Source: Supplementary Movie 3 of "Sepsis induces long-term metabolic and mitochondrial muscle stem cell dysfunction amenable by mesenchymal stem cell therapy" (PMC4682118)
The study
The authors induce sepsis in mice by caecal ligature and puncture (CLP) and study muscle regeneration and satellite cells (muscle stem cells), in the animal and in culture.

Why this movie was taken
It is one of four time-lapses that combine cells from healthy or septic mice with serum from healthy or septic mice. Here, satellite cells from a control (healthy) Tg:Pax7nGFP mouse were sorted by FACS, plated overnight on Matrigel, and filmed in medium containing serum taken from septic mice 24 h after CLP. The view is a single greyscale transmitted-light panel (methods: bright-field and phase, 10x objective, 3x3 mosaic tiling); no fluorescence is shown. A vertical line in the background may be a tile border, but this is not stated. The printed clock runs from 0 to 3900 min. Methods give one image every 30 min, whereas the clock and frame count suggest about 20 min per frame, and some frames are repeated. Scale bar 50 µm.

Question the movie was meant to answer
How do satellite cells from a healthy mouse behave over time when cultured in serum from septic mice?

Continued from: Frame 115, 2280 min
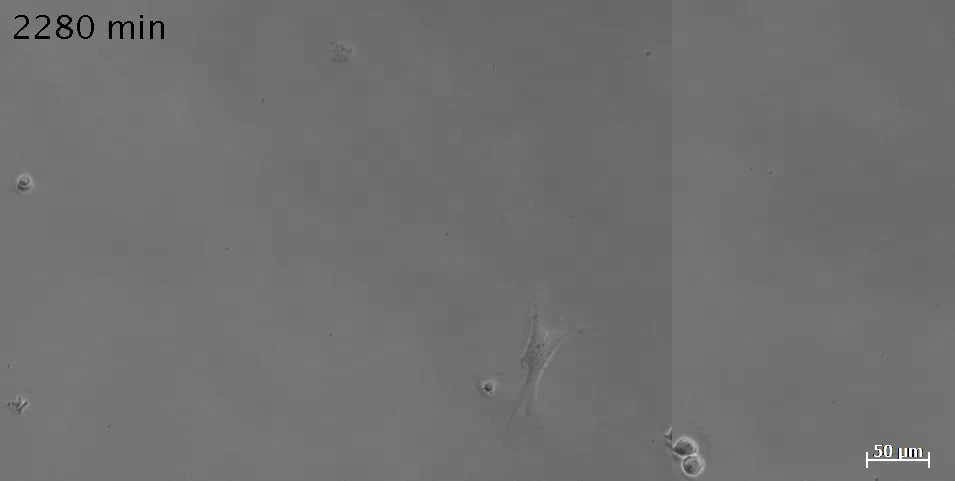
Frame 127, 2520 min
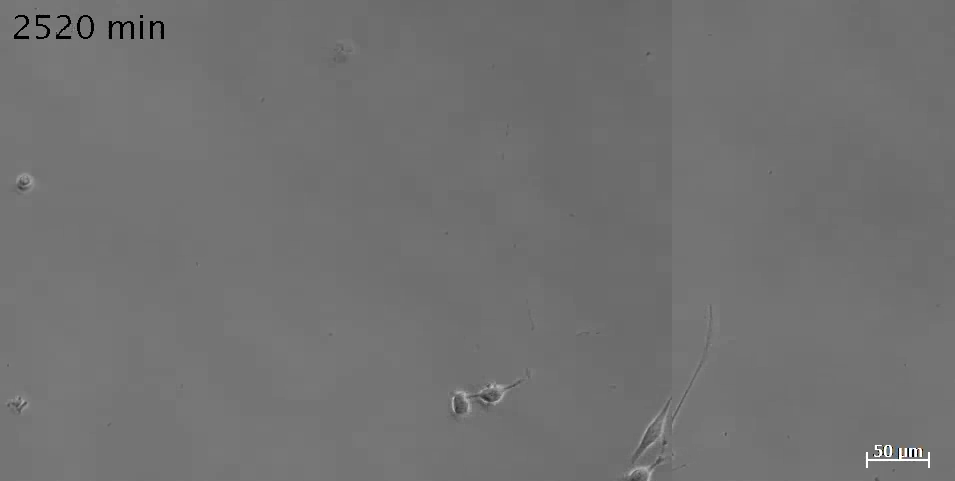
The sister's remaining daughter divides in septic serum, about 20 h after her own birth, so the 16-19 h range I gave for this lineage's cycles was too narrow. She first crawls along a path of about 100 µm, ending some 70 µm away by 2400 min, tearing free of her old processes and leaving strands on the matrix. She stays spread until 2440 min, is rounding by 2460 min and is a smooth 20 µm sphere at 2480 min. At 2500 min she is two touching bodies, and by 2520 min they are about 25 µm apart. A thin link between them is probably the intercellular bridge before abscission, though a retracting process is possible. One daughter already has a process of about 30 µm, so protrusion restarts quickly.

The 2280 min pair has respread too, one cell earlier than the other. A process grows from the pair to nearly 100 µm, mostly by 2400 min, then holds while both bodies shift the opposite way, probably becoming a tail.

The small sphere becomes ragged at 2300 min and collapses to a speck by 2380 min as the migrating cell passes, which supports a fragment or dying cell; engulfment cannot be excluded.

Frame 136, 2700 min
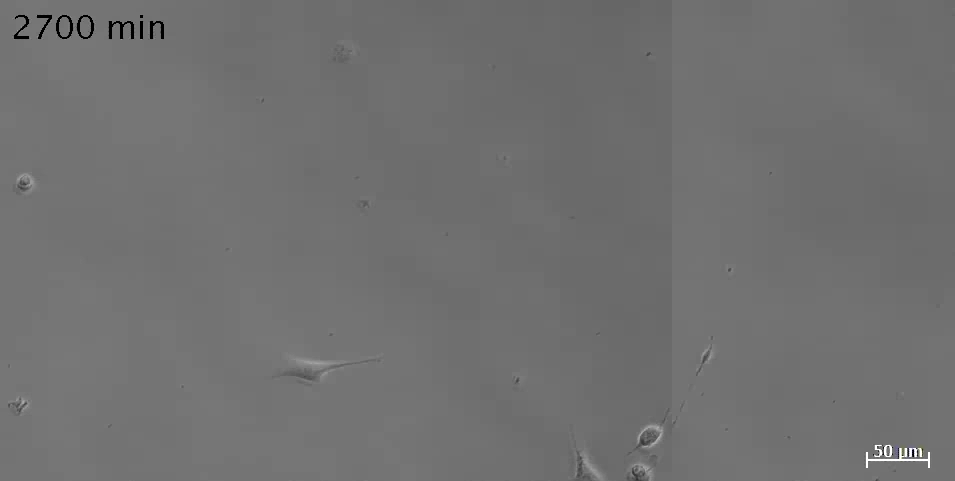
The two newest daughters separate and become migratory within 40 min of the previous frame, so adhesion and polarity are rebuilt quickly after mitosis in septic serum. At 2540 min a thin thread still joins them as they crawl apart, and by 2560 min they lie about 115 µm apart, one trailing a strand back toward their birthplace. Any bridge has therefore probably been cut or torn; a granule left nearby could be shed membrane or a midbody remnant.

One daughter crawls over 100 µm, mostly by 2640 min, then turns into a spread cell with a thin process. The other spreads into a triangle, touches the 2280 min pair by 2660 min, shifts along it by 2680 min and has drawn away by 2700 min. That fits contact inhibition of locomotion, but is only one encounter.

The pair's bodies round up from about 2560 min and stay put. At about 7 h old, mitosis is unlikely, and weakened adhesion is possible. Their long process swells midway by 2580 min and shortens by roughly 25 µm, becoming a spindle on a thread that looks broken by 2700 min. Cytoplasm probably gathers as actomyosin contracts. This supports reading the earlier small spindle as a cell fragment.

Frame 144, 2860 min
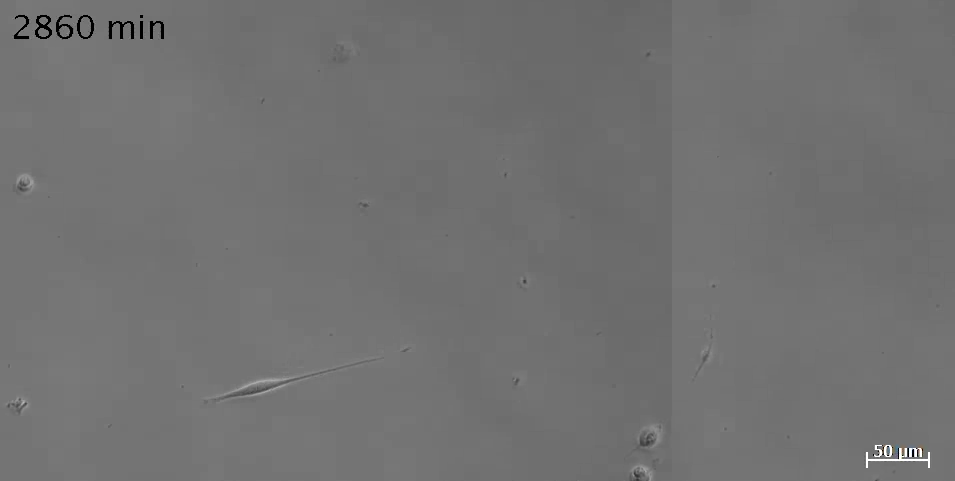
The newest daughter that stayed clear of the pair becomes a long spindle and crawls away from her thin process. By 2760 min her broad lamella has narrowed to a point; both ends then lengthen until she spans about 160 µm at 2840 min, with her body advancing roughly 35 µm overall. Between 2840 and 2860 min the rear tip parts, leaving a speck while the process shortens by about 20 µm. Actomyosin tension probably outpaced release of the rear adhesions, making this process a tail. Her sister continues away from the 2280 min pair and leaves the field by 2740-2760 min.

The pair stays rounded and becomes more granular; the body fully in view loses its bright outline between 2740 and 2800 min, after the other. Nearly 10 h after division, this makes dying more likely than at 2700 min, without proving it or implicating septic serum. The thread to their former process is no longer visible by 2760 min, and the small spindle remains, separated from the pair by a gap of about 40-50 µm. It is probably an anucleate fragment, strengthening that reading of the earlier spindle.

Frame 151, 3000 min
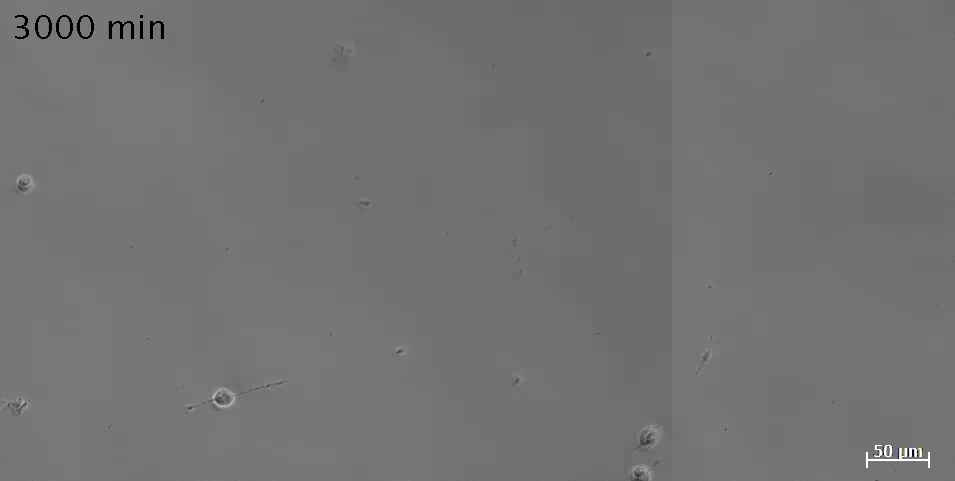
The newest daughter loses her polarised form and probably much of her hold on the matrix. Between 2860 and 2880 min she abruptly loses most of her long process, shortening from about 150 to 60 µm, probably as its rear adhesions gave way. By 2900 min her body is rounding between two thin processes, and it becomes a sphere about 17 µm across that stays nearly in place.

This does not look like the earlier mitoses: she is only about 8 h old, and roughly 100 min after rounding began there is no furrow or pair. From 2960 min her processes become beaded, which suggests that the cytoskeleton inside them is breaking down and the membrane is pearling. Early death is plausible, but recovery is still possible.

The piece left by her tail lengthens to about 20 µm by 2900 min, then compacts by 3000 min, like the earlier fragments. The 2280 min pair stays rounded and granular. A shared late decline could reflect septic serum, depleted medium or imaging stress, which only the control cultures can separate.

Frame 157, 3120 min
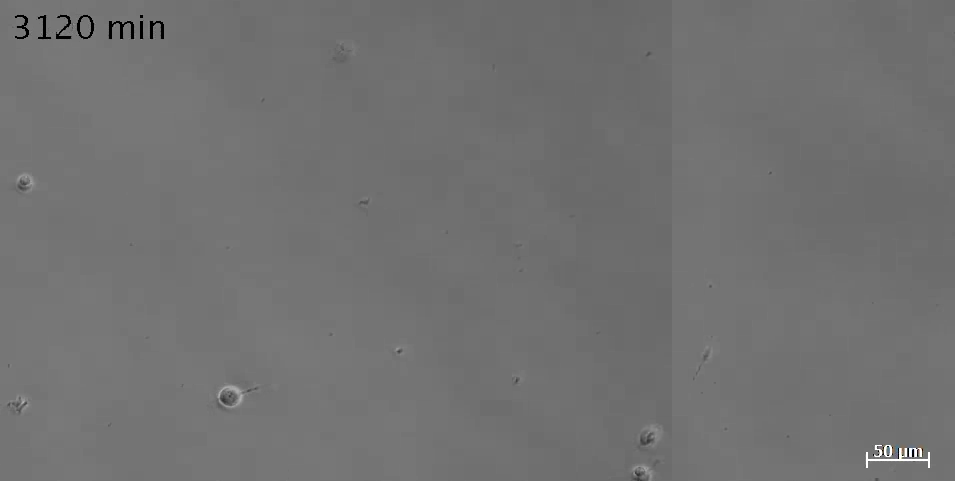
The newest daughter draws in her remaining processes and settles into a nearly isolated sphere. She takes up the process on one side completely by about 3060 min, its bead sliding into her body without being left on the matrix. The opposite one shortens from roughly 40 to 15 µm, mostly by 3060 min and slowly afterwards, while her body shifts only about 5 µm toward it. Membrane tension or residual actomyosin contraction probably pulls them in once the adhesions let go. The bead's recovery means the beading I described at 3000 min is weaker evidence of a cytoskeleton breaking down, since retracting processes can also bead.

More than 3 h of rounding without a furrow makes mitosis very unlikely. She keeps the bright outline that the 2280 min pair lost, so her membrane is probably intact, and detachment or early death both remain possible. The pair and the fragments scarcely change, and no cell in view is now migrating.

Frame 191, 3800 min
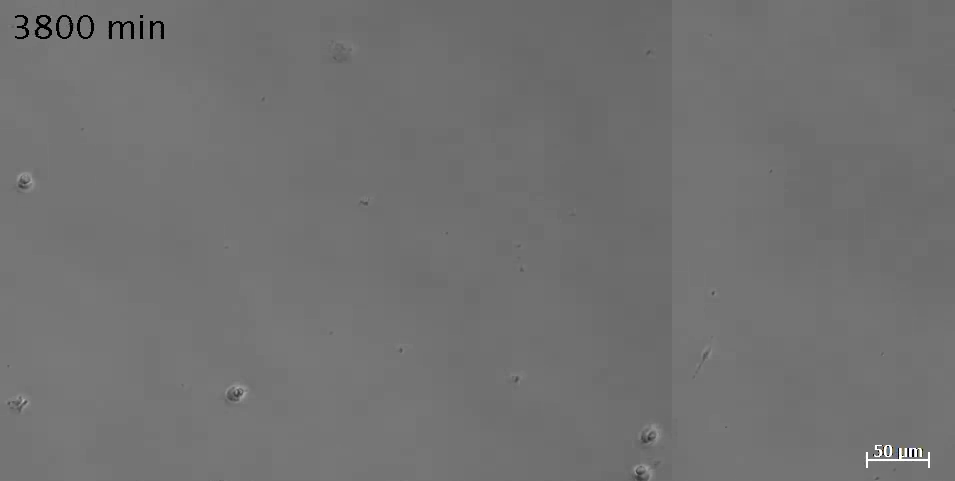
The newest daughter has probably died. Between 3120 and 3240 min, at about 10-12 h old, she loses her last process and, by 3240 min, the bright outline I had taken as a sign of an intact membrane. Her body shrinks slightly and turns coarse and granular, and it moves only about 2 µm. She then stays almost unchanged for over 9 h. This probably reflects loss of membrane integrity and condensation of her contents, perhaps late apoptosis followed by secondary necrosis. Without a viability marker, the route cannot be told. Simple detachment, which I left open at 3120 min, is now much less likely.

The 2280 min pair went through the same change earlier and is equally static, which strengthens death there too. The spindle fragment persists, while a compact fragment near the daughter fades by 3340 min.

No living-looking cell enters the field, so the fate of kin that migrated out is unknown. This lineage divided repeatedly in septic serum before its visible members failed; blaming the serum still needs the control cultures.

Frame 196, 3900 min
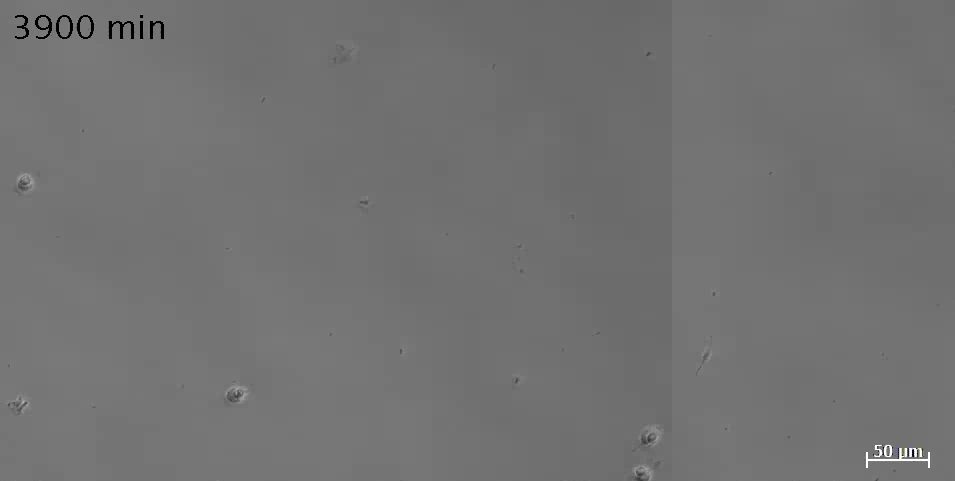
The visible cells do not change over these last 100 min. The newest daughter and the 2280 min pair stay rounded, coarse and granular, with no spreading, process or blebbing. The only movement is about 1 µm, shared by everything on the matrix, so it is drift and not crawling. The daughter has now been inert for about 11 h, whereas living cells of this lineage reshaped within 20-40 min, so recovery is very unlikely. Her remains probably persist because a sorted culture has few or no phagocytes to clear them. The small spindle is also still there, about 19 h after it appeared to separate, and probably survives only as an inert remnant stuck to the matrix.

Overall, this healthy donor's lineage attached, migrated and divided repeatedly in septic serum, with cycles of roughly 16-20 h, before its visible members failed. Kin that left the field may still be alive, and only the matched healthy-serum cultures can show whether the serum slowed or killed these cells.

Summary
Satellite cells freed from their niche activate, adhere to the matrix, migrate and divide. Here one polarised founder from a healthy mouse crawled until about 80 min, rounded by 100-120 min and gave two migrating daughters by 180 min. The cells moved by letting opposed ends compete: probably actin-driven protrusion gained adhesion at one end while actomyosin pulled in the other, so fronts and tails often exchanged roles. Both daughters divided, at about 1120-1140 and 1240-1280 min. A returning cell, probably kin, divided by 2280 min, and the sister's remaining daughter at about 2480-2500 min, with cycles of roughly 16-20 h. The newest cells respread and one pair separated quickly, but decline followed. The 2280 min pair was rounded by 2600 min and granular by 2800-2860 min. One newest daughter lost her long process by 2880 min, became a sphere, turned granular by 3240 min and stayed inert until 3900 min. These three probably died, while kin that left the field remain unaccounted for.

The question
The movie answers this partly. Healthy satellite cells in septic serum can attach, migrate, divide over about three rounds and respread, so this serum does not block those functions outright. Divisions are seen at 120-180, 1120-1140, 1240-1280, 2260-2280 and 2480-2500 min, and active migration until about 2860 min. The cells remaining in view then stop moving and probably die (2740-3240 min, unchanged to 3900 min).

Alone, the movie cannot show whether septic serum slowed the cycle or caused the deaths: it follows essentially one lineage, some kin leave, and there is no viability marker. The companion movies make an effect of the serum more likely. With healthy serum, two sister cells from a healthy mouse divide about 12 h after their birth, another cluster of divisions follows about 10 h later, and a crowded field of spread cells is still dividing at 3900 min. Septic-mouse cells in healthy serum divide late but are alive at the end. In septic-mouse cells with septic serum, the two visible cells never divide and both are inert by about 780 min. If all were filmed alike, long culture or imaging stress alone is then a weaker explanation for the late failure. One field per condition, with very different cell densities, still falls short of proof.

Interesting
1. Three cells from two separate late divisions respread, at least partly, and then failed within roughly 5-12 h. This could mean damage inherited through mitosis, a slow toxic effect of the serum, or too few neighbours to support survival. The failure is fairly certain, the cause unknown. Caspase and membrane-integrity dyes, serum replacement and control sera at matched cell density would separate these.

2. Pieces of tail detach, contract into spindles and persist, one for about 19 h. They are probably anucleate fragments that briefly keep a working actomyosin cortex. I am fairly confident about their origin, since one was seen being severed from a long tail at 1420-1440 min, but not that they lack a nucleus. A nuclear reporter with a membrane label and calcein would test this.

3. The first-generation sisters divided about two hours apart, after some 16 and 18 h, and a later cell took about 20 h. On cultured fibres the mean between first and second divisions was 10 h, with a range of 5 to nearly 18 h (PMC3157006), and two sisters in the healthy-serum movie took about 12 h. Septic serum may therefore lengthen the cycle, perhaps more with time. Confidence is low with so few cells. Tracking many lineages with a FUCCI reporter and MyoD or myogenin reporters, in fresh versus aged and septic versus healthy serum, would test it.

